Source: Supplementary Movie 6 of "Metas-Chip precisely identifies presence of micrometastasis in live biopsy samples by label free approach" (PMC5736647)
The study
The authors build a chip whose electrodes are each covered by a single human umbilical vein endothelial cell (HUVEC). They add unprocessed breast tumour or lymph node samples, or cell lines, and follow the HUVECs by electrical impedance and time-lapse microscopy.

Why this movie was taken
Patient samples also contain immune cells, so the authors filmed HUVECs with white blood cells (WBCs) from the blood of a healthy donor. Companion movies use non-malignant and malignant lymph node samples. This is label-free transmitted-light imaging in a single field; no fluorescent marker is described, so the overall tint is not a reporter. The inset at lower right shows an example HUVEC (red label) and an example "WBC or other cells" (green label). An opening text banner covers part of the field. The orange slider on the top bar shows elapsed time; the only printed time is 7:00, apparently hours. Frame interval and scale are not given, and no electrodes are identified in the frames.

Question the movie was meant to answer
How do HUVECs and healthy-donor WBCs behave when kept together, and do the HUVECs' shape, surface or attachment change over time?

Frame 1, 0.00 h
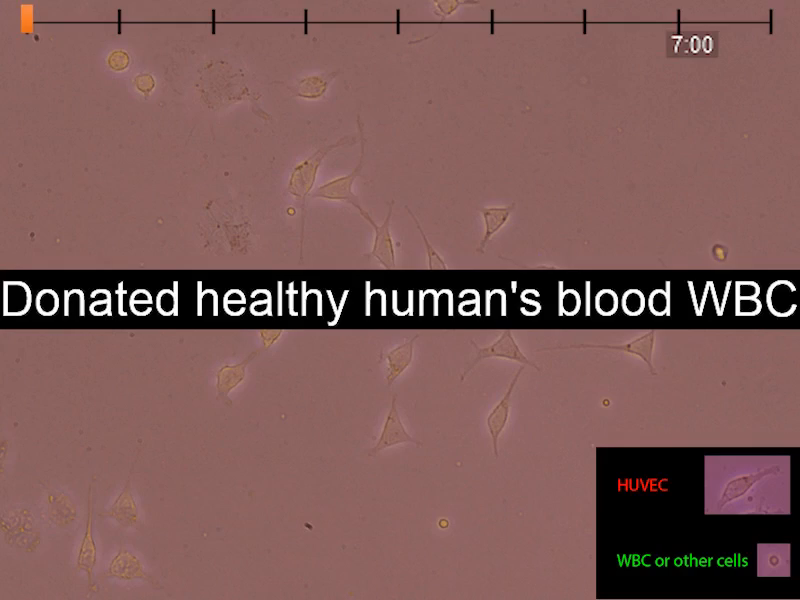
Human umbilical vein endothelial cells (HUVECs) line vessels in the body, gripping their matrix through integrin adhesions and pulling on it with actin and myosin, while VE-cadherin junctions join them into a barrier. On the chip, a spread cell impedes current over its electrode, so retraction or detachment should lower the impedance. The experiment asks whether healthy-donor white blood cells alone provoke such a loss of attachment, since patient samples contain immune cells too. In other work, resting endothelium binds leukocytes weakly, whereas cytokines such as TNF induce E-selectin, ICAM-1 and VCAM-1, which capture them firmly.

At the start, most HUVECs are attached and under tension: they are spindle-shaped or triangular, with long, tapering processes anchored far from the cell body. They are sparse, with only a few touching neighbours, so this is a set of largely single, probably motile cells rather than a sealed monolayer. The population is uneven: two larger round cells are poorly spread, perhaps HUVECs still attaching or rounding up, and a few very flat, granular cells may be over-spread or unhealthy. The small, round, refractile cells matching the WBC example are few, and most lie apart from the HUVECs, with no clear sign of engagement yet.

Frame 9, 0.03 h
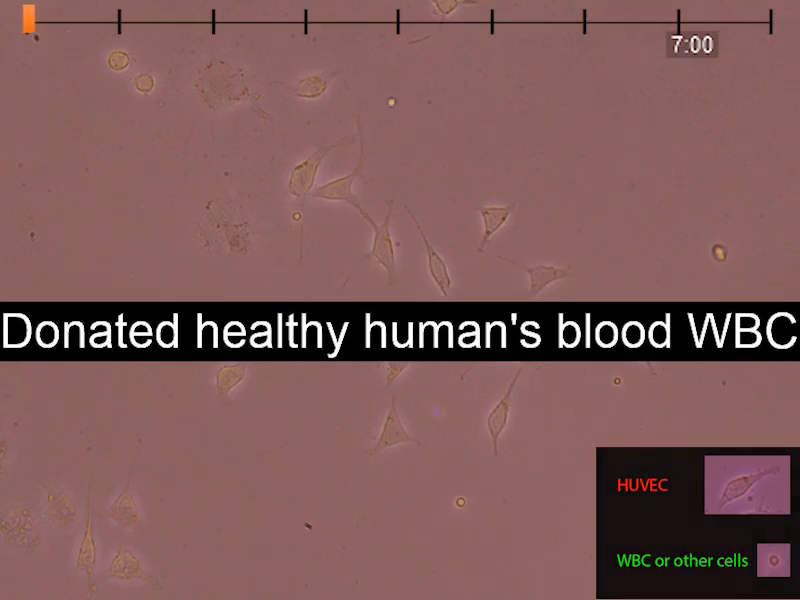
The HUVECs hold their adhesions over these first couple of minutes. Their bodies and thin processes keep the same outline and anchorage, as expected because adhesion turnover and retraction usually take many minutes. A spindle-shaped and a triangular HUVEC, previously hidden by the banner, are also well spread.

The small WBC-like cells are the mobile part of the system. Two in the open area below the HUVECs shift step by step in nearly the same direction, each by two to three of its own diameters, while staying round. Shared direction without a polarised shape suggests passive drift in the medium, so these cells are probably not yet firmly adherent; crawling leukocytes normally flatten and extend a leading edge. A third moves less and on a different course, ending beside a HUVEC's long process. That could be drift or an early encounter, but one brief approach does not show capture, and the HUVEC does not visibly respond.

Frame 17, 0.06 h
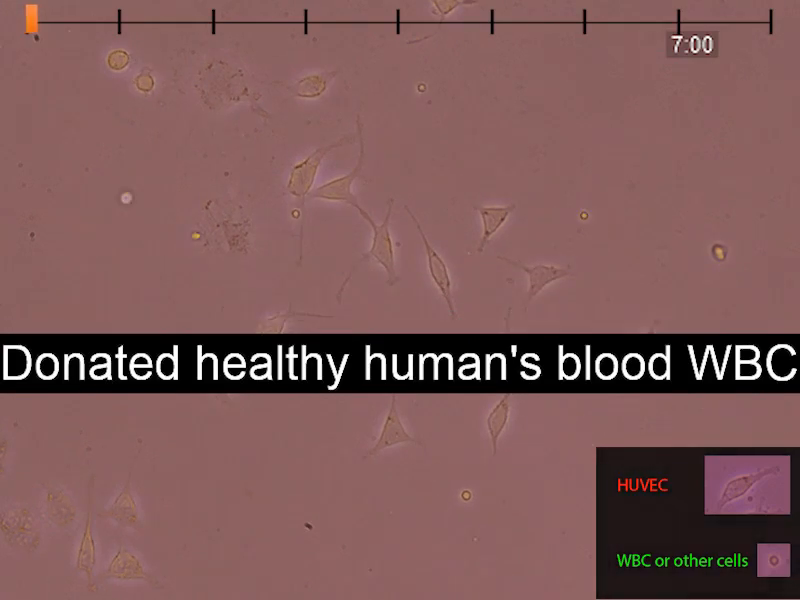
White cells are still arriving at the HUVEC layer, apparently by settling out of suspension rather than crawling. Several small round cells in the upper half drift in roughly the same oblique direction. Two of them change from bright, defocused dots to sharply ringed cells as they move, as expected for cells sinking into the focal plane, and one of these then nearly stops. Two others, still bright or blurred and so probably higher in the medium, make long shifts; one comes to lie beside a flat, granular cell. The ringed cell in the lower open area now creeps less than a diameter. Slower movement near the surface fits residual fluid flow, which weakens close to the substrate, and supports passive drift.

The white cell beside the long HUVEC process has barely moved. It may be weakly tethered, or may simply have settled there; it has not flattened. The visible HUVECs keep their shape and anchorage, so these early arrivals have not triggered retraction within these two minutes.

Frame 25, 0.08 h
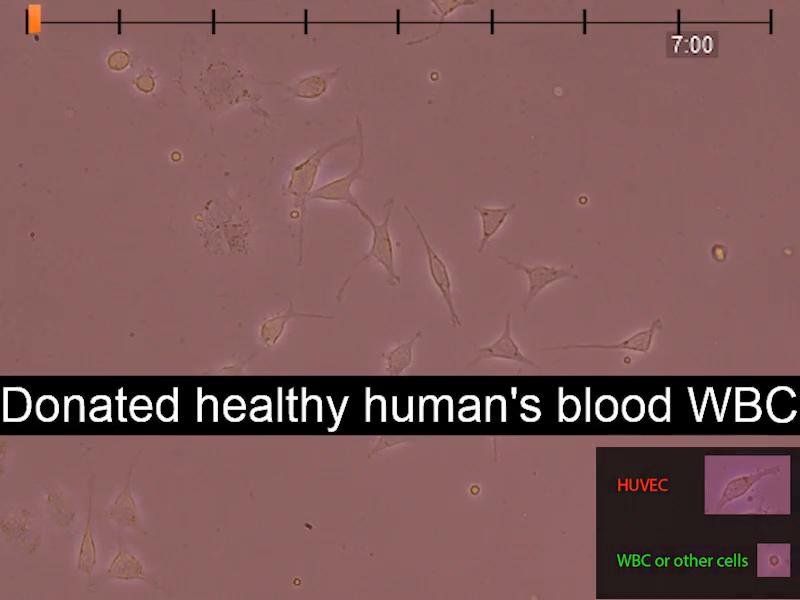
White cells keep settling among the HUVECs, and those reaching the surface slow down sharply. The bright, defocused cell left of the paired HUVECs makes one long shift, becomes sharply ringed, then barely moves; the small cell near the triangular HUVECs also moves more in the first step than in the second. This supports sinking into slower fluid near the substrate, although weak adhesion could contribute. The cell beside the long process stays put and round. The bright cell by the flat, granular HUVEC now sits at its margin and looks drawn out rather than round. It may be tumbling, or briefly tethered at one point, but it has not flattened, so contact has not visibly become spreading. New blurred cells show that delivery continues.

The HUVECs remain anchored. The lower process of the central spindle-shaped cell lengthens slightly and steadily while its body stays in place, probably actin-driven protrusion. No white cell touches that tip, so this looks like ordinary exploratory motility rather than a contact response. The long-tailed HUVEC uncovered by the banner has a white cell close beneath it, whose arrival was hidden.

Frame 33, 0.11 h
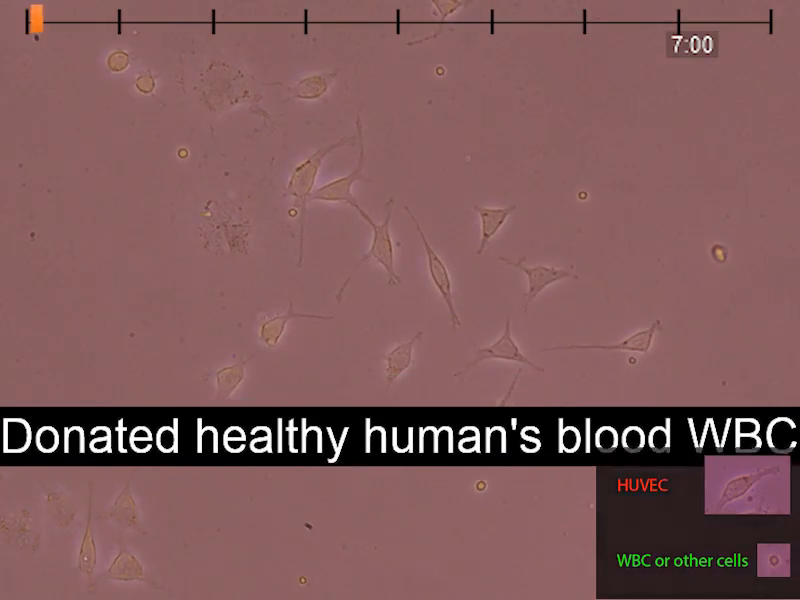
The white cells that have reached the substrate are still being carried along and have not locked down. Most of the sharply ringed cells, scattered from the upper field to the open area below, creep by up to about a diameter in a roughly shared direction, staying round. They include the cell left of the paired HUVECs that had nearly stopped, so its earlier slowing was not firm adhesion. The cell beneath the long-tailed HUVEC also slides along its body. The one at the flat, granular HUVEC shifts inward over its edge, still wedge-shaped, so proximity alone is not holding it; tumbling or a brief one-point contact could explain its shape. The cell beside the long process remains the exception, barely moving, perhaps through a weak tether.

A small bright body, smaller than the ringed white cells, now overlies the spindle-shaped HUVEC at lower left, but it has drifted there from outside the cell and is probably passing above it.

The HUVECs keep their adhesions and outlines. The central cell's lower process no longer lengthens measurably, consistent with intermittent exploratory protrusion.

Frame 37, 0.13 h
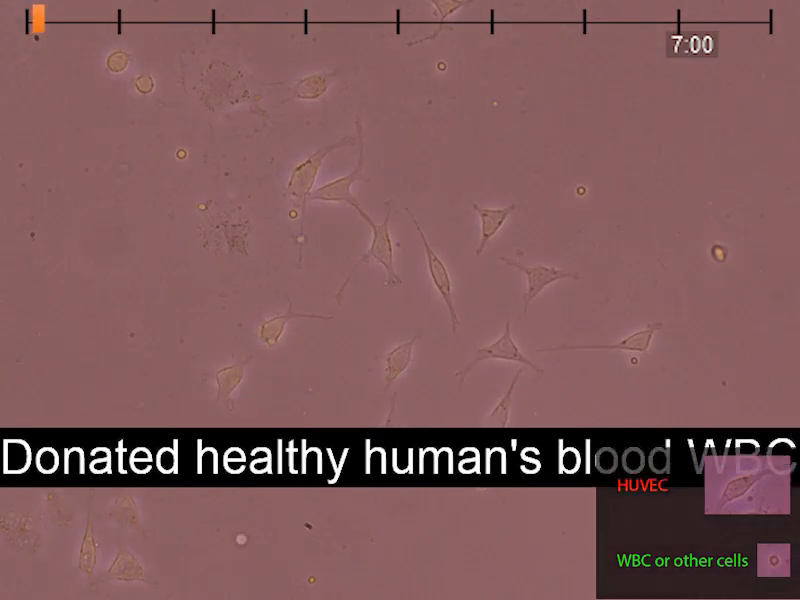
Flow over the HUVEC layer seems to be losing its common direction, while the white cells remain only loosely held. The ringed cells still shift by up to about a diameter, but their headings now differ. The one in the lowest open area moves farthest, and the one left of the paired HUVECs barely moves. Fading or locally swirling flow probably explains this better than the steady drift inferred earlier. Independent crawling is less likely, since all stay round.

The white cell on the flat, granular HUVEC slides back out to its margin, so it was not captured there. The one beside the long process still hardly moves, consistent with a weak tether or simple resting. Delivery continues: new pale, defocused bodies include one overlying that same process, probably above it.

The HUVECs remain anchored. Their process tips shift only slightly, within ordinary exploratory motility, with no retraction beside a white cell. Those newly uncovered below are also spread.

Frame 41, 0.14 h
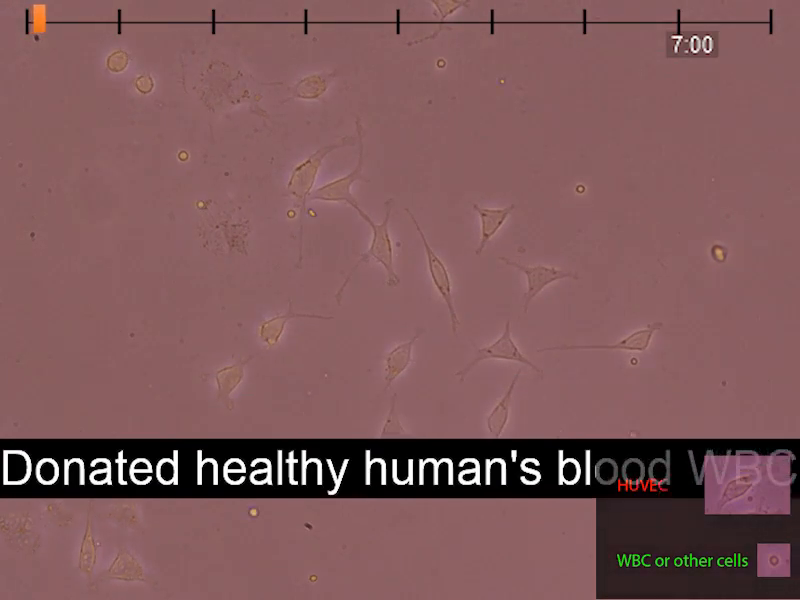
White cells are still sinking toward the HUVEC layer, and the medium above it is still moving. Three pale, defocused cells, in the upper field, beside the paired HUVECs and in the lower open area, each travel several diameters in nearly the same oblique direction while coming closer to focus. The pale body that overlay the long HUVEC process has cleared it and now appears as a more sharply outlined cell on the process's other side, so it was passing above rather than bound. The earlier inference that flow was losing its common direction needs limiting to the substrate, where the ringed cells shift only a fraction of a diameter, with mixed headings. Slow near-surface fluid probably explains most of this difference, though weak adhesion could add to it.

The white cell first seen beside that process remains close and round, with no sign of spreading. The HUVECs keep their outlines and anchored tips, and two more fully uncovered below the central group are also spread, so adhesion still appears unaffected by this early delivery.

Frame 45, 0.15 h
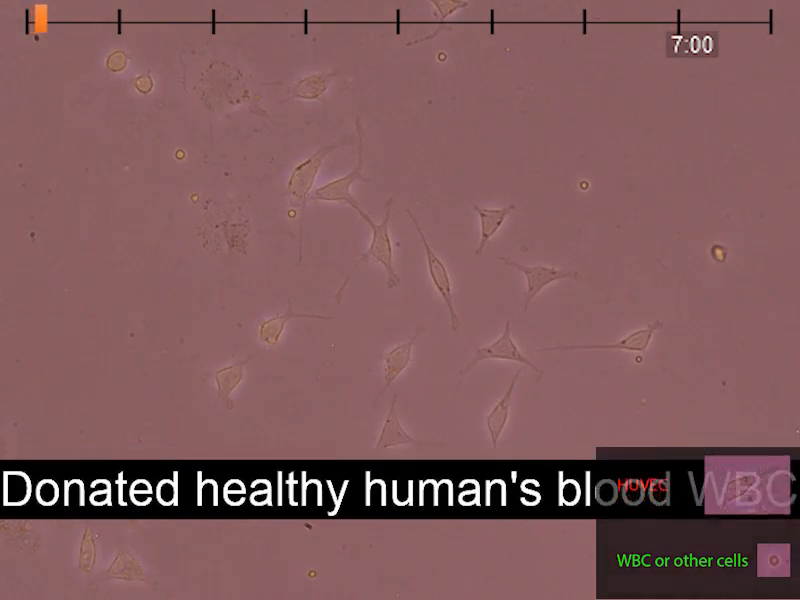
The white cells near the substrate are still carried by slow fluid, and they again share a direction: every ringed cell that can be followed shifts at least slightly toward the top edge, most by less than about a diameter, without losing its round shape. The sideways parts of these steps differ in sign and are smaller. A weak common drift with random thermal jostling of individual cells explains this better than independent crawling, though so few cells make it tentative.

The white cell at the flat, granular HUVEC slides off its margin, so that contact was not firm. The body that had passed over the long HUVEC process is no longer visible beside it, so it was not held there. The cell first seen beside that process stays put, still consistent with a weak tether or simple resting.

The HUVECs keep their outlines and anchorage, including the now fully uncovered triangular cell, which is well spread.

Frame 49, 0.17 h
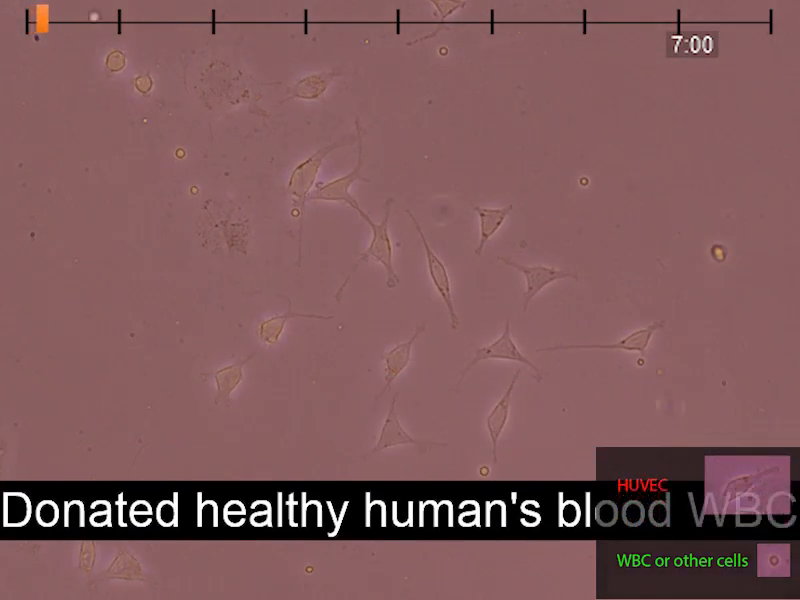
The white cells near the substrate remain loosely held and keep their shared drift. Ringed cells on both the left and right, in the upper field and in the open area below mostly shift toward the top edge by about a diameter or less, while the one beneath the long-tailed HUVEC creeps the opposite way. Slow fluid motion explains this, and none has flattened as a crawling cell would.

The white cell beside the paired HUVECs' long process moves a fraction of a diameter and now abuts it. That is contact, but not yet evidence of firm capture. A small, paler round body has also appeared in the notch between the paired HUVECs; it could be a small white cell or another blood cell, and one frame cannot show whether it is held. Pale, defocused bodies show that delivery continues.

The HUVECs stay anchored while one edge remodels. A rounded foot below the HUVEC left of the central group gives way to two short stubs in the same place. The foot had been stationary, so this is probably local retraction of a protrusion. The cell body keeps its place and spread shape.

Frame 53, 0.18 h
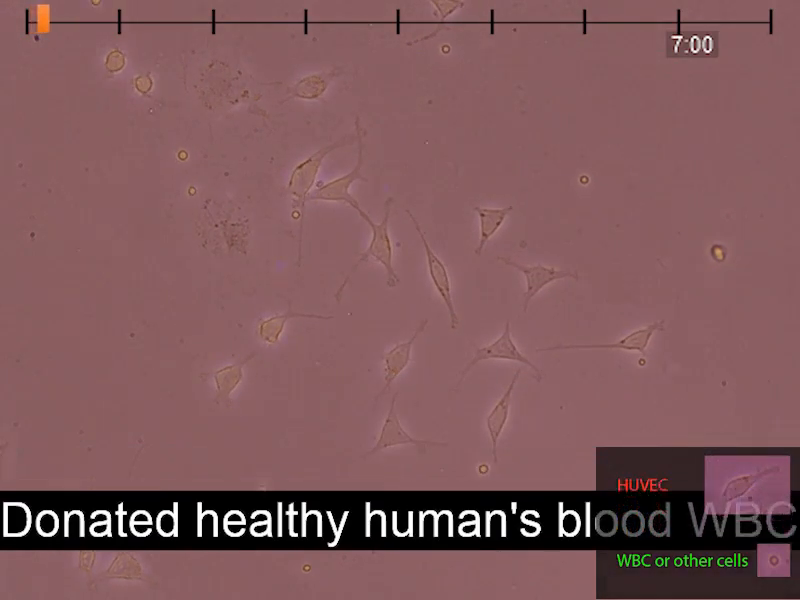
The white cells near the substrate have almost stopped drifting but still show no sign of firm adhesion. Ringed cells in the upper field, along the right and in the open area below shift by only a fraction of a diameter, with mixed headings, and all stay round. Because cells touching HUVECs and cells lying well apart from them slow together, weakening fluid motion explains this better than capture by the endothelium. The white cell against the paired HUVECs' long process still abuts it but behaves much like its free neighbours, so its stillness is now weaker evidence for a tether.

The HUVECs remain anchored. The spindle-shaped cell above the lower triangular HUVEC appears to push its upper process slightly farther out, while its body stays in place, and the triangular cell's left tip may also lengthen. No white cell touches either tip, so this is probably exploratory, actin-driven protrusion, although thin tips are hard to trace at this contrast.

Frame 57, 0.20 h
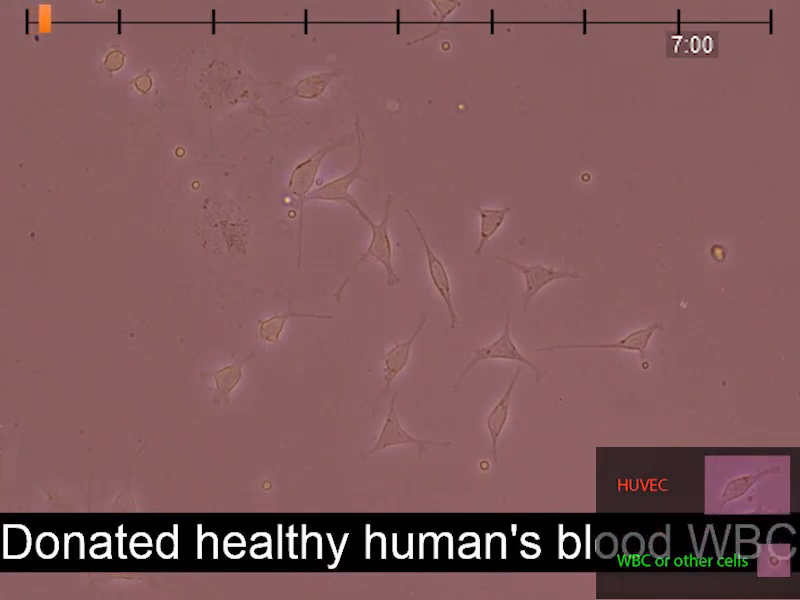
The white cells near the substrate remain loosely held, and the one abutting the paired HUVECs' long process has now slipped about half a diameter clear of it. It stays round, so that contact was not firm capture, which further weakens the earlier suggestion of a tether. Ringed cells elsewhere also shift by less than a diameter with mixed headings, including the one beneath the long-tailed HUVEC, as expected of weak residual fluid motion. New bright, defocused bodies, one over the base of that same process, show that delivery continues; this one may simply be passing above. The white cell now visible in the lower open area was probably uncovered by the banner.

The HUVECs stay anchored while their edges remain active. The lower triangular cell shows a short spur beneath its right process, and the spindle-shaped cell above it may extend its upper tip slightly again. No white cell touches either, so these are probably exploratory, actin-driven protrusions.

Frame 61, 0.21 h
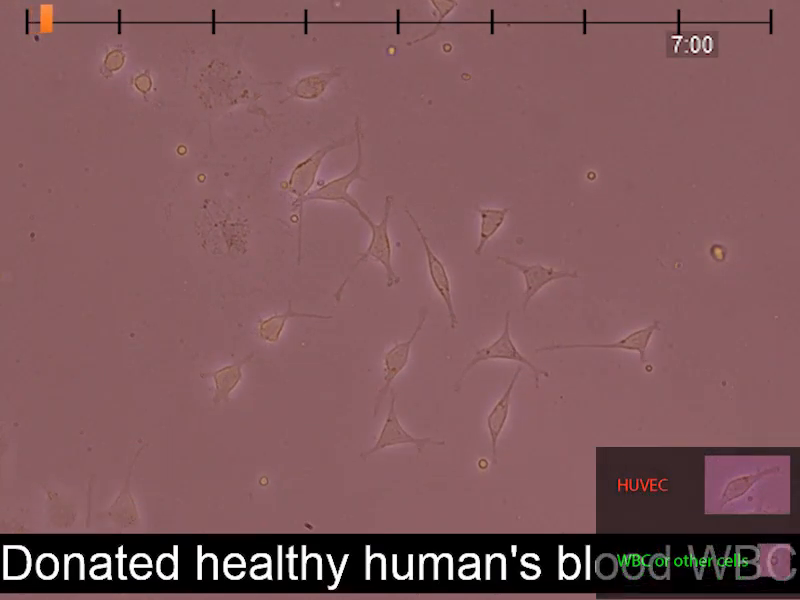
White cells near the HUVECs still make no lasting contact. The one that had slipped clear of the paired HUVECs' long process moves back toward it by a fraction of a diameter, so it seems to wander beside the process rather than being drawn to or repelled by it. The bright body at that process's base is no longer there. A similar body now lies higher, along the left HUVEC's margin, and if it is the same cell, it has slid past without being held. Other ringed cells shift by about a diameter or less with mixed headings, still round, as weak fluid motion would produce.

The HUVECs stay anchored while individual processes probably adjust. The spindle-shaped cell's upper tip appears slightly longer again, strengthening the case for slow protrusion. The triangular cell below may draw its right tip back slightly, with no white cell nearby. Such small, opposing changes fit normal turnover of protrusions better than a coordinated loss of adhesion.

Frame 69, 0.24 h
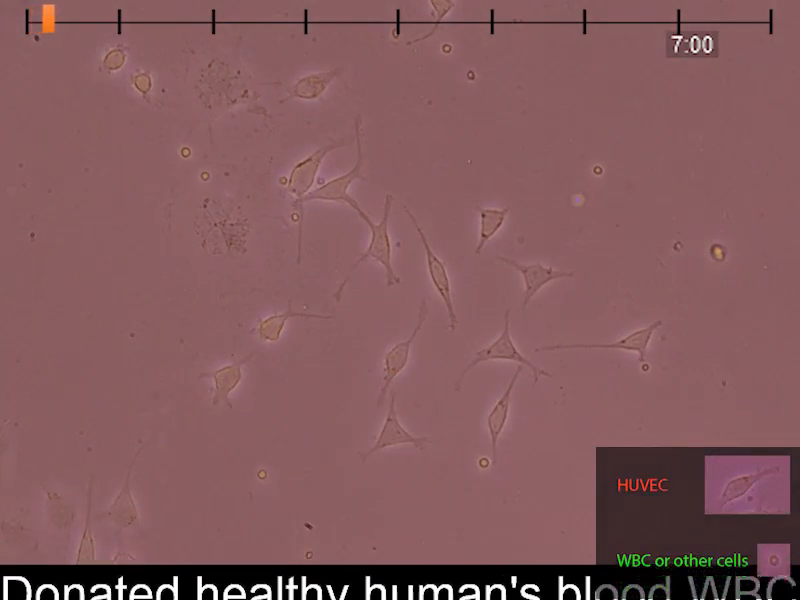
The HUVECs are remodelling individual processes while staying attached, and two neighbours now show this clearly. The lower triangular cell steadily shortens its right process, confirming the retraction suspected last time. The spindle-shaped cell above it keeps pushing its upper process outward while its lower tip draws back slightly. Its body has not moved, so this could be early front-rear polarisation, with actin driving one end and adhesions releasing at the other, but not yet migration. No white cell touches these tips, so spontaneous motility is the likelier cause, although soluble signals cannot be excluded.

White cells continue to settle: one in the upper field and one on the right change from pale, defocused bodies to sharply ringed cells, while a new blurred cell appears nearby. Ringed cells elsewhere shift by less than about a diameter and remain round. The cell beside the paired HUVECs' long process stays close, still without clear capture. A newly uncovered HUVEC at lower left is spread, with a long process.

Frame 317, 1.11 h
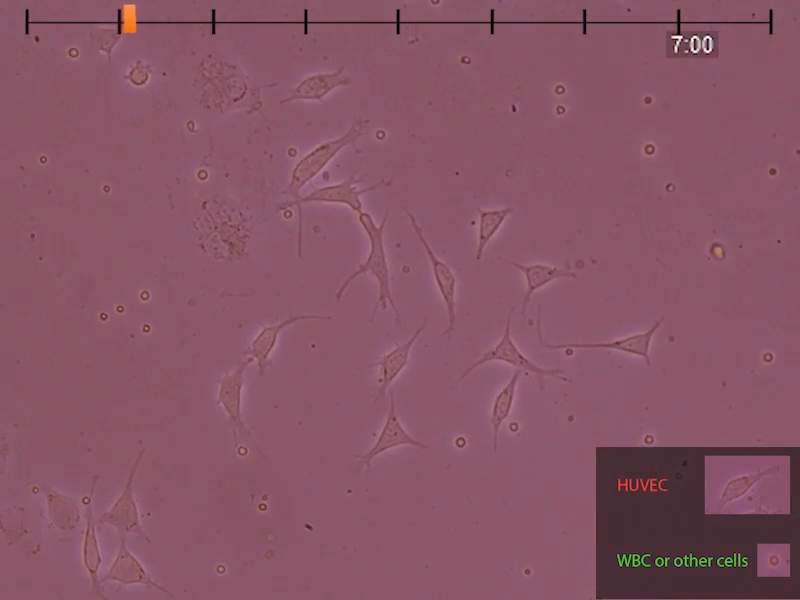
The HUVECs are actively remodelling but not losing attachment. At lower left, the cell with the long, curved process extends a short arm early on that meets its neighbour, and both bodies then elongate. The neighbour later sends a process down to beside a white cell already lying there; chance encounter is as likely as attraction. The central cell lengthens its lower right process, while the right member of the paired HUVECs loses its tall upper process. Actin-driven extension and local adhesion release probably explain both.

The spindle-shaped cell abruptly shortens its upper process, then regrows it with the body in place, so the polarisation suggested earlier was not sustained. Of the two poorly spread round cells, one elongates and moves away; the other alternates between elongated and round, so rounding here is reversible.

More white cells have settled, including a loose group of four. Most stay round, but a few are now clearly active. From about 0.4 h one between the two flat, granular HUVECs keeps changing shape; a larger neighbour stretches into a dumbbell at about 0.65 h and rounds up again; a third, beside the upper-left HUVEC, elongates and moves off near 1 h. Reversible elongation points to actin-driven amoeboid motility, which drift alone would not produce. The cell beside the long process lingers without spreading, and the small body between the paired HUVECs stays in that gap.

